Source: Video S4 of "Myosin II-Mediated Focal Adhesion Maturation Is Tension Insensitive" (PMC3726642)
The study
The authors vary myosin II activity in U2OS human osteosarcoma cells with different doses of Y-27632, an inhibitor of Rho-kinase (ROCK). They film actin and focal adhesions while measuring the traction the cell exerts on a soft gel, to test what cellular tension does in the growth and stability of adhesions.

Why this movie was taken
It is the highest dose in the series, 10 µM; companion movies show an untreated cell and cells in 2 and 5 µM. Cells were incubated in the drug for 1 hour beforehand. The cell sits on a fibronectin-coated polyacrylamide gel (shear modulus 2.8 kPa) containing far-red beads, imaged by spinning-disk confocal at 37°C. Left: actin (GFP-actin). Middle: paxillin, a focal adhesion protein (mApple-paxillin). Both are in greyscale. Right: traction stress magnitude computed from bead displacements, blue low to red high, colour bar in Pa. Clock in min:sec, 00:00 to 25:00, 51 frames, so about 30 s apart. Scale bar 20 µm.

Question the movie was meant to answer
At this dose, how do actin, paxillin and traction stress look, and do they change over time?

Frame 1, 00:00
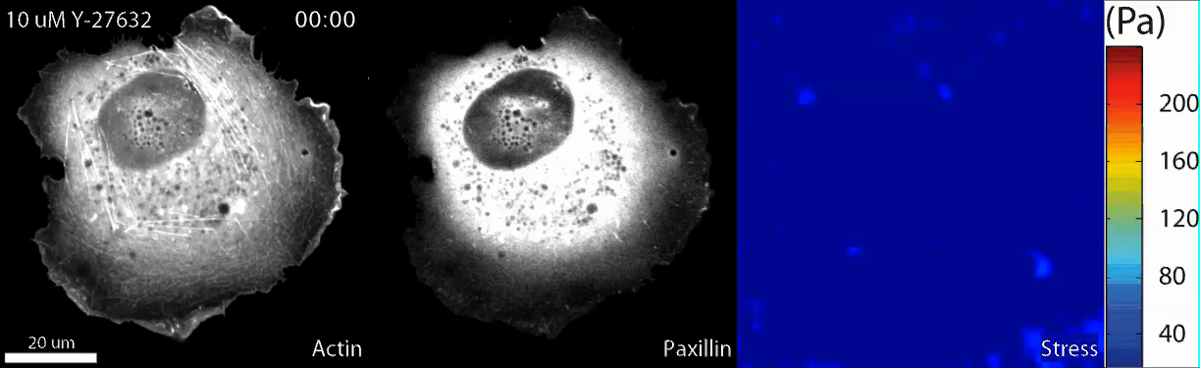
A U2OS cell grips fibronectin through integrins, and paxillin joins the adhesions that link those integrins to actin. Normally Rho-kinase keeps myosin II active, both by phosphorylating its light chain and by inhibiting the phosphatase that reverses this. Myosin then pulls on actin bundles, adhesions typically enlarge and elongate, and the gel is strained. Y-27632 weakens this drive, so the movie asks what actin and adhesions do when tension is very low. After an hour in drug, the main response has probably already happened, and there is no pre-drug frame to compare.

The cell remains broadly spread but exerts almost no measurable traction: stress sits near the bottom of the scale, and its faint patches are no stronger than those beyond the cell's edge, so they may be noise. Some straight actin bundles persist around the nucleus, so bundling is not abolished, though these bundles evidently transmit little force to the gel. Farther out, actin forms a finer meshwork with a bright, scalloped rim, suggesting that Rac- and Arp2/3-type assembly continues without strong contraction. Paxillin is mostly diffuse in the thick cell centre, with only tiny spots or streaks near the margin and no large, elongated adhesions; the central glare could hide small ones.

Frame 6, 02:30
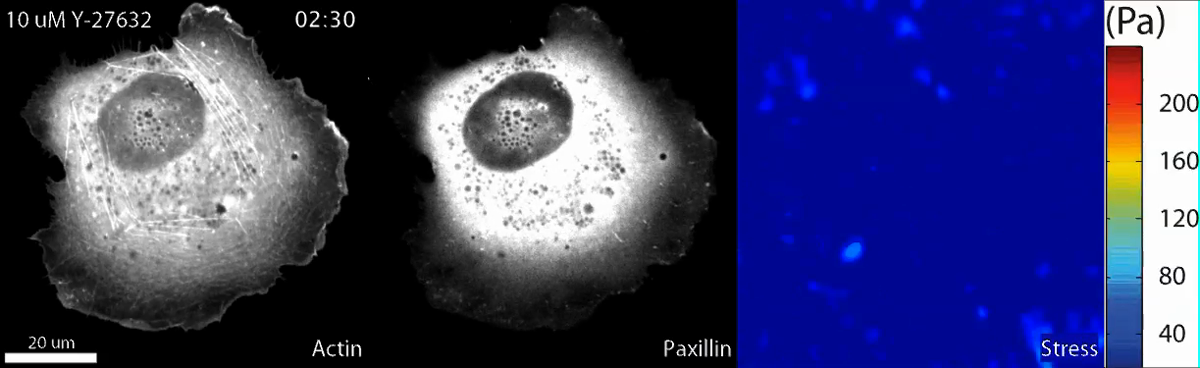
The cell keeps remodelling its edge while tension stays minimal, drawing in beside the nucleus as it protrudes elsewhere. Over 2.5 minutes the margin nearest the nucleus withdraws about 2–3 µm, leaving a row of thin straight fibres where the sheet had been. These are probably retraction fibres, still held at old attachment sites, so some withdrawal is possible at this dose, whether by residual contraction or by loss of adhesion. Meanwhile the lower-left margin pushes out about 1 µm, the top lobe broadens, and the bright, scalloped rim away from the nucleus becomes smoother and thinner as it advances slightly. This fits lamellipodia probably driven by Rac and Arp2/3, which need little myosin pull. The perinuclear bundles hold their arrangement, and paxillin remains in tiny peripheral spots.

Traction shows no sustained rise: most weak patches come and go within 30 to 60 seconds. One small patch, just below where bundles meet under the nucleus, stays from 00:30 at roughly 50 to 65 Pa; another recurs near the left bundles' upper end. These could be residual pull from surviving bundles, but patches also recur beyond the cell edge, so bead-tracking error remains possible.

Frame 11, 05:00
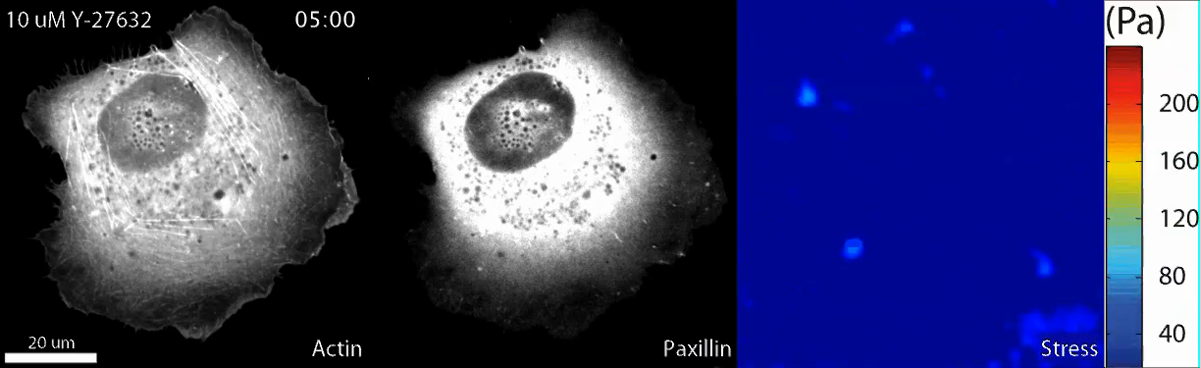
The cell continues to extend its margin away from the nucleus without building up tension, as expected if branched-actin protrusion runs largely independently of ROCK-driven contraction. That margin moves 2–3 µm outward at one corner and becomes more angular, the top lobe broadens, and the lower edge pushes out a blunt point by about 2 µm. On the opposite side the margin beside the nucleus withdraws a further 1–2 µm and its row of thin fibres lengthens, so the cell is spreading on one side while drawing in on the other. The bright actin along the upper part of the far rim fades by about 04:00, so assembly probably shifts between sites. The perinuclear bundles keep their arrangement. Paxillin stays mostly in tiny spots, but one mark at the lower corner of the far margin brightens and holds its place at about 2 µm long, so a small adhesion can still form and last there.

Traction stays very low. The patches below the nucleus and near the left bundles' upper end persist, fluctuating up to roughly 70 Pa. A third appears beside the new paxillin mark at 04:30. Positions near bundle ends and an adhesion modestly favour residual pull, though a fixed bead-reference error could also recur in place, and stress still appears beyond the cell.

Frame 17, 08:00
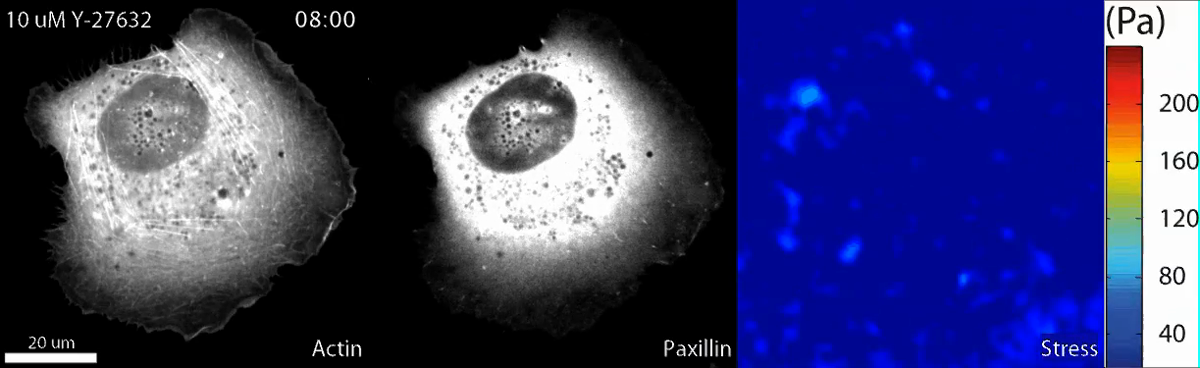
The cell stays in the same low-tension state, with no sign over these three minutes that contractility is recovering. The hollow between the top lobe and the far margin fills out by 2–2.5 µm, while the angular corner below it draws back about 1 µm and the blunt point changes little. On the left side the margin withdraws about 1.5 µm and thin fibres lengthen in front of it, so these are more likely retraction fibres than filopodia. Branched-actin protrusion on one side and withdrawal on the other therefore nearly balance, with spread area falling by only about 1%. The perinuclear bundles keep their layout. Paxillin forms only small peripheral marks, the largest about 2 µm long, so bundle persistence alone is not enough to build large adhesions here.

The two patches near the left bundles' ends hold their places at roughly 45 to 65 Pa, consistent with weak residual pull, but an equally strong one sits just beyond the cell edge near the tips of the right-hand bundles. From 06:00, fainter patches flicker along the left margin, perhaps at small, short-lived adhesions. By 08:00, however, speckles appear across the whole field, including beyond the cell, so much of this spread is probably bead-tracking noise rather than rising tension.

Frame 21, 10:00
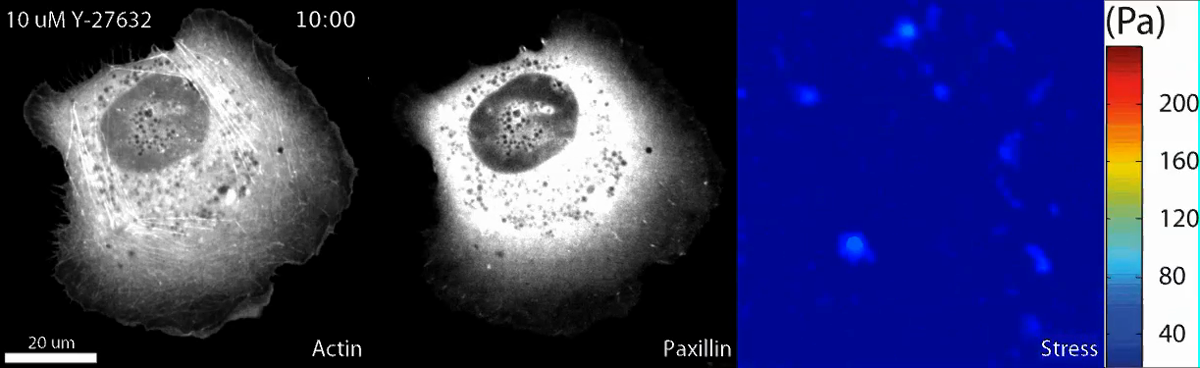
The cell redistributes its protrusive activity without regaining tension. A thin actin-bright strip on the lower margin, just begun at 08:00, widens into a veil that advances about 2.5 µm by 10:00. The step beside it is therefore made mainly by this advance past a stationary neighbour, not by withdrawal. A fresh lamellipodium built by branched-actin assembly is the likely cause, and it grows at roughly 1 µm per minute without detectable new traction beneath it. The margin away from the nucleus hardly moves as its actin rim dims, and the left margin draws in slightly behind its fibres. The perinuclear bundles keep their layout, and paxillin shows no large adhesions under the new veil, only fine peripheral marks.

Most of the field-wide stress speckle clears by 09:00, which supports reading it as tracking noise. The patch below the nucleus persists at about 50 to 65 Pa, while the one near the left bundles' upper end weakens. The one just outside the right-hand bundles' tips strengthens a little by 10:00. A patch at the lower end of the far margin lasts throughout beside small, fixed paxillin marks, perhaps from actin flow pulling on them, though a local bead error is possible. None approaches 100 Pa, so contractility shows no sign of recovering.

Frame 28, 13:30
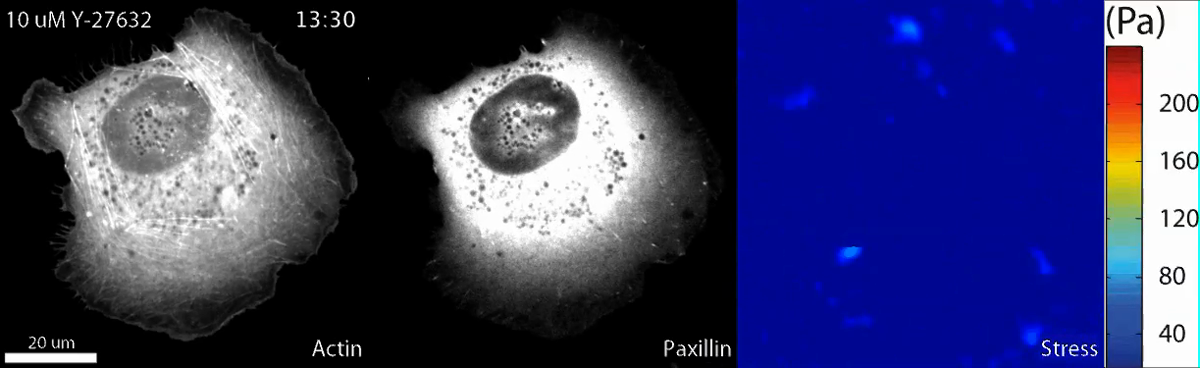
The cell keeps shifting where it protrudes while its pull on the gel stays tiny. The veil on the lower margin stops advancing: its outer part folds back at 10:30, the fold becomes a bright ridge along the edge by 11:00–12:00, and the margin ends about 1 µm behind its 10:00 position as the ridge dims. This is the usual fate of a lamellipodium that fails to anchor, which folds up as a ruffle, and paxillin shows no large adhesion beneath it. The small lobe on the nuclear side instead pushes out about 3 µm and spreads at its tip. From about 12:00 a second, smaller veil fills in between the fibres on the left margin, so a withdrawn edge can protrude again. A small paxillin mark also appears on the outer edge of the top lobe and stays in place.

The perinuclear bundles persist, and the one below the nucleus looks more distinct, through bundling or a slight focus change. Stress speckle returns briefly at 10:30–11:00 and clears by 12:00. The patch where bundles meet below the nucleus then peaks near 90–100 Pa in the single frame at 12:30 and falls again. The patch just outside the cell near the right-hand bundles peaks in that same frame, so a shared tracking error is as likely as a pulse of pull. Nothing suggests contractility is recovering.

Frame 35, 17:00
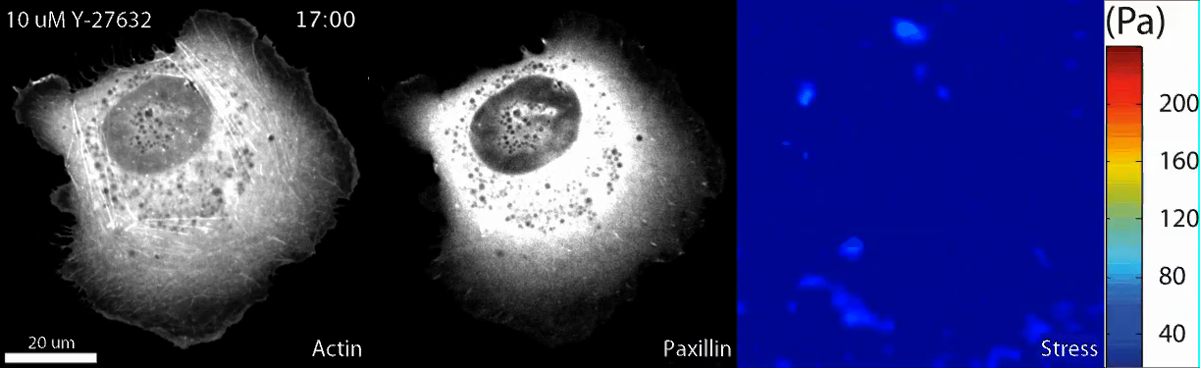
The cell still remodels its edge by local, short-lived bursts of actin assembly while its overall tension stays minimal. At 14:00 one flank of the small nuclear-side lobe brightens sharply in actin and, more faintly, in paxillin, then fades over about 1.5 minutes. From 15:30 the opposite flank brightens in turn and is still bright at 17:00. Both fit ruffles, because a folded edge is thicker, rather than adhesion growth. The first flank draws in as it folds, so the lobe narrows and its earlier advance does not continue. Just below it, the second small lobe fills the gap between the fibres and becomes rounded. The lower margin extends about 1.5 µm into a blunter point. On the far side, by 15:00, a notch with thin fibres across it opens in the margin, so withdrawal has begun there too. The perinuclear bundles persist. Paxillin forms only small peripheral marks, though several hold their places, and the one on the top lobe's outer edge has brightened.

The patch below the nucleus weakens by 14:30 and partly recovers by 16:00, and the one at the left bundles' upper end reappears by 16:00, with neither above roughly 70 Pa. Stress spreads along the lower-left margin at 17:00, where short paxillin streaks lie, but only in that last frame. Stress outside the cell recurs throughout, so persistence alone cannot prove pull.

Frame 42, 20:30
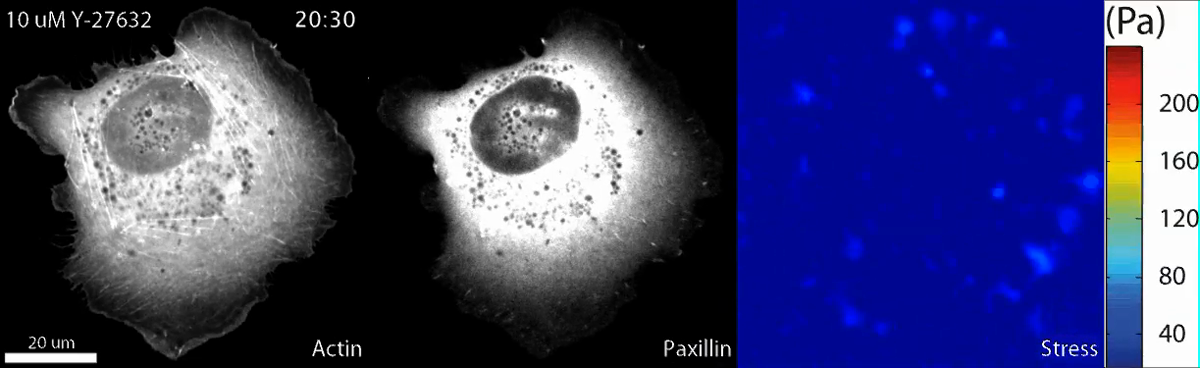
The cell keeps trading protrusion at one part of its edge for withdrawal at another, still without building strong tension. The small nuclear-side lobe, which had narrowed, pushes out again by about 1 µm with an actin-bright rim, and the lower point extends roughly 3 µm. From about 18:30 thin veils also grow between the fibres on the upper nuclear-side margin, so lamellipodia refill ground the cell had given up. Renewed branched-actin assembly probably drives all three. The margin away from the nucleus draws in by 1–1.5 µm, and the notch already on its lower flank, crossed by thin fibres, becomes clearer. Paxillin marks along that margin stay put while the edge between them recedes, as if they anchor it. Most remain tiny, but the mark on the top lobe's outer edge roughly doubles in brightness. The main perinuclear bundles persist.

The stress spread along the lower-left margin at 17:00 shrinks within a minute, so it was not a sustained rise. The patch below the nucleus fades almost to background by 20:00. One at the lower end of the far margin holds at about 40–50 Pa beside fixed paxillin marks, which favours weak real pull there; others join along that edge by 20:00. Speckles return widely by 20:30, and a stronger patch just beyond the cell edge near the right-hand bundles' tips keeps error a serious alternative.

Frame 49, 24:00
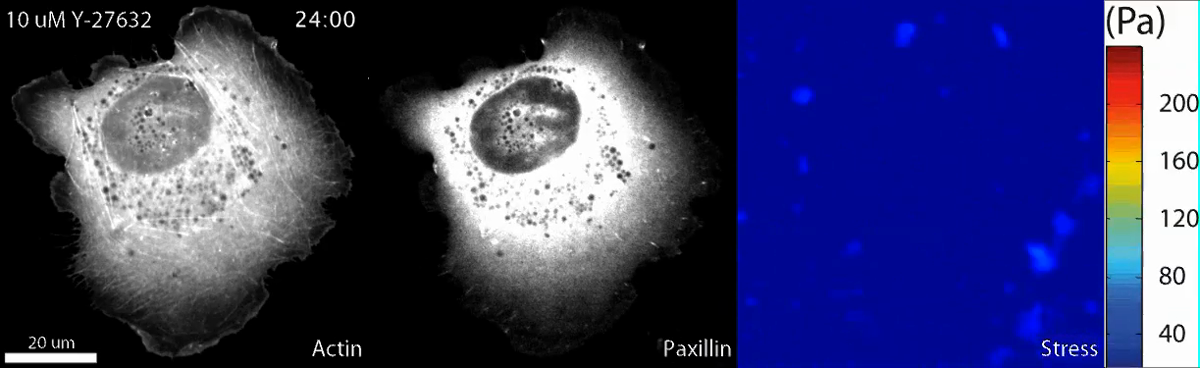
The cell now draws in more of its margin while still spreading elsewhere, so edge remodelling continues without a return of strong tension. The notch on the margin away from the nucleus deepens by 21:30, and from about 22:30 further scallops open above it. The lower-left margin also withdraws 1–2 µm, exposing spikes. The lower point, by contrast, widens into a broad lobe with an actin-bright rim, and a veil on the upper nuclear-side margin spreads about 1.5 µm over its old fibres. Local loss of branched-actin assembly, or weak pulling, could open the notches; renewed assembly probably drives the lobes. Paxillin shows no large adhesions, but the mark on the top lobe's outer edge grows to nearly 2 µm long. It could be a small adhesion enlarging under low force, though an actin ring there by 23:30 suggests a fold may add to it. The bundle below the nucleus becomes fainter, through partial disassembly or a focus change, while the lateral bundles persist.

Stress spreads along the lower-left margin at 21:00–22:00, then is gone by 23:00. It falls on short paxillin streaks near the margin that is withdrawing, so brief real pull is plausible. Weak stress also flickers within about 3 µm of the growing mark. The patch below the nucleus recovers by 22:00 and weakens again by 24:00. The patch at the lower far margin persists at roughly 35–50 Pa, though stress beyond the cell nearby keeps tracking error possible.

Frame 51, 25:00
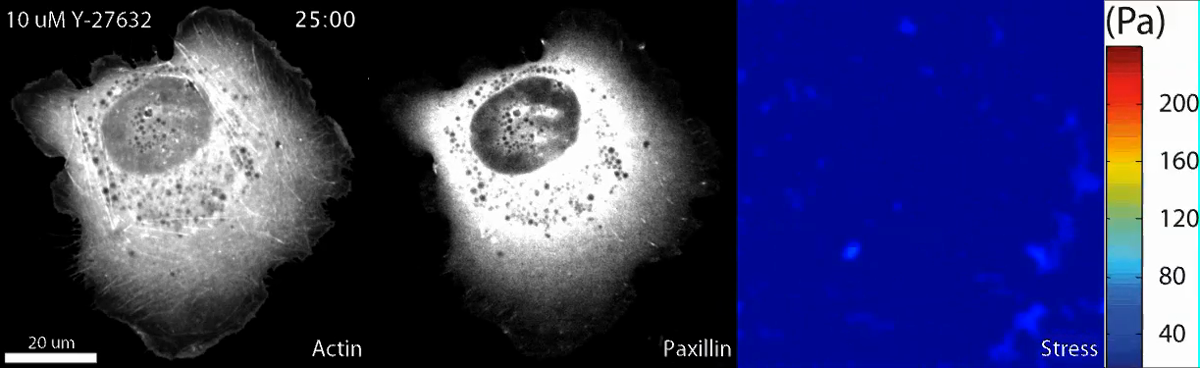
The cell ends the movie in the low-tension state in which it began. Over this last minute its outline barely moves: the scallops on the margin away from the nucleus and the broad lower lobe keep their shape, and the lateral bundles persist. A short actin-bright strip on the far margin at 25:00 shows that edge assembly has not stopped. Paxillin stays as small marks at the edge, with no further growth.

The patch below the nucleus rises again, but only to roughly 45 Pa by 25:00, while the one at the left bundles' upper end disappears after 24:30, so any pull at bundle ends is weak and unsteady. Two patches at the upper margin lie within a few micrometres of small paxillin spots, but fade while those spots remain. Stress beyond the lower margin persists, so tracking error still limits this reading.

Across 25 minutes, protrusion, slow withdrawal and surviving bundles accompany small, mostly long-lasting adhesions and minimal traction. Elsewhere, partial myosin inhibition also shrinks adhesions while making them last longer (PMC12386929). This fits adhesion enlargement, rather than adhesion persistence, needing more tension than remains here, though one drugged cell cannot prove it.

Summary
In a spread U2OS cell, myosin II normally pulls actin bundles against integrin adhesions, which strains the gel and is thought to help adhesions enlarge. Y-27632 weakens this pull by inhibiting ROCK. The cell is already in a low-tension state at 00:00 and stays there.

Its edge still remodels. The margin beside the nucleus withdraws several micrometres, mostly in the first 10 minutes, leaving probable retraction fibres, while the far and lower margins protrude, probably through Rac- and Arp2/3-driven assembly. The nucleus shifts about 1.8 µm away from the withdrawn side. Later, small lobes refill the withdrawn edge from 12:00 and 18:30, ruffles flare for about 1.5 minutes on the nuclear-side lobe at 14:00–17:00, and the far margin notches from 15:00, more deeply after 21:00. Spread area changes by only a few per cent.

Straight lateral bundles persist beside the nucleus, though the one below it looks fainter late on. Paxillin forms only small peripheral spots or short streaks, several fixed in place for most of the movie. Weak stress patches fluctuate, mostly at or below about 70 Pa, with one single-frame peak near 90–100 Pa at 12:30. Protrusion and slow withdrawal therefore continue without large adhesions or sustained recovery of traction.

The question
Actin keeps some perinuclear bundles, a fine meshwork and a changing protrusive rim. Paxillin is mostly diffuse, with marginal marks about 2 µm long or less; a few of these grow slowly, but none becomes a large adhesion. Traction is near the bottom of the scale throughout, whereas the untreated and 2 µM companion cells reach the top of the same scale and the 5 µM cell is intermediate in adhesions and mostly below 80 Pa. Frames 00:00, 05:00, 13:30, 20:30 and 25:00 show this: edge shape and weak patches change, but the overall state does not.

The movie answers clearly how this cell looks and that it changes little overall. It answers only partly whether the weak patches are real traction: similar stress appears outside the cell, and central glare may hide small adhesions. The patch at the lower end of the far margin, beside fixed paxillin marks, is the best candidate. One cell per dose, with no pre-drug frame, cannot establish the drug's effect or a tension threshold.

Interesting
First, small adhesions last although they do not become large. Three or four paxillin marks hold their places for 20 minutes or more, and one on the top lobe's edge grows from nothing to nearly 2 µm between about 09:00 and 24:00. Low tension may slow turnover, as reported for partly inhibited myosin (PMC12386929), or the growing mark may partly be a membrane fold. Persistence is clear; growth as an adhesion is less so. TIRF of paxillin with a second adhesion protein, and washout of the drug, would tell.

Second, the cell withdraws beside the nucleus and later refills that ground. Residual myosin could pull the edge in, or adhesions could fail under membrane tension. I am confident of the withdrawal and refilling, not of the cause. Adding blebbistatin, and edge kymographs with a Rac sensor, could separate these. Lateral bundles also outlast an hour of ROCK inhibition; cutting them by laser would show whether they still carry tension, with a cell-free gel measuring stress error.

Third, many round bodies around the nucleus exclude both GFP-actin and mApple-paxillin. They could be vacuoles, macropinosomes or lipid droplets. The companion cells show far fewer, but one cell per dose cannot tie them to the drug. Their presence is clear, their identity unknown. Dextran uptake, a lipid dye and imaging before and after drug would tell.

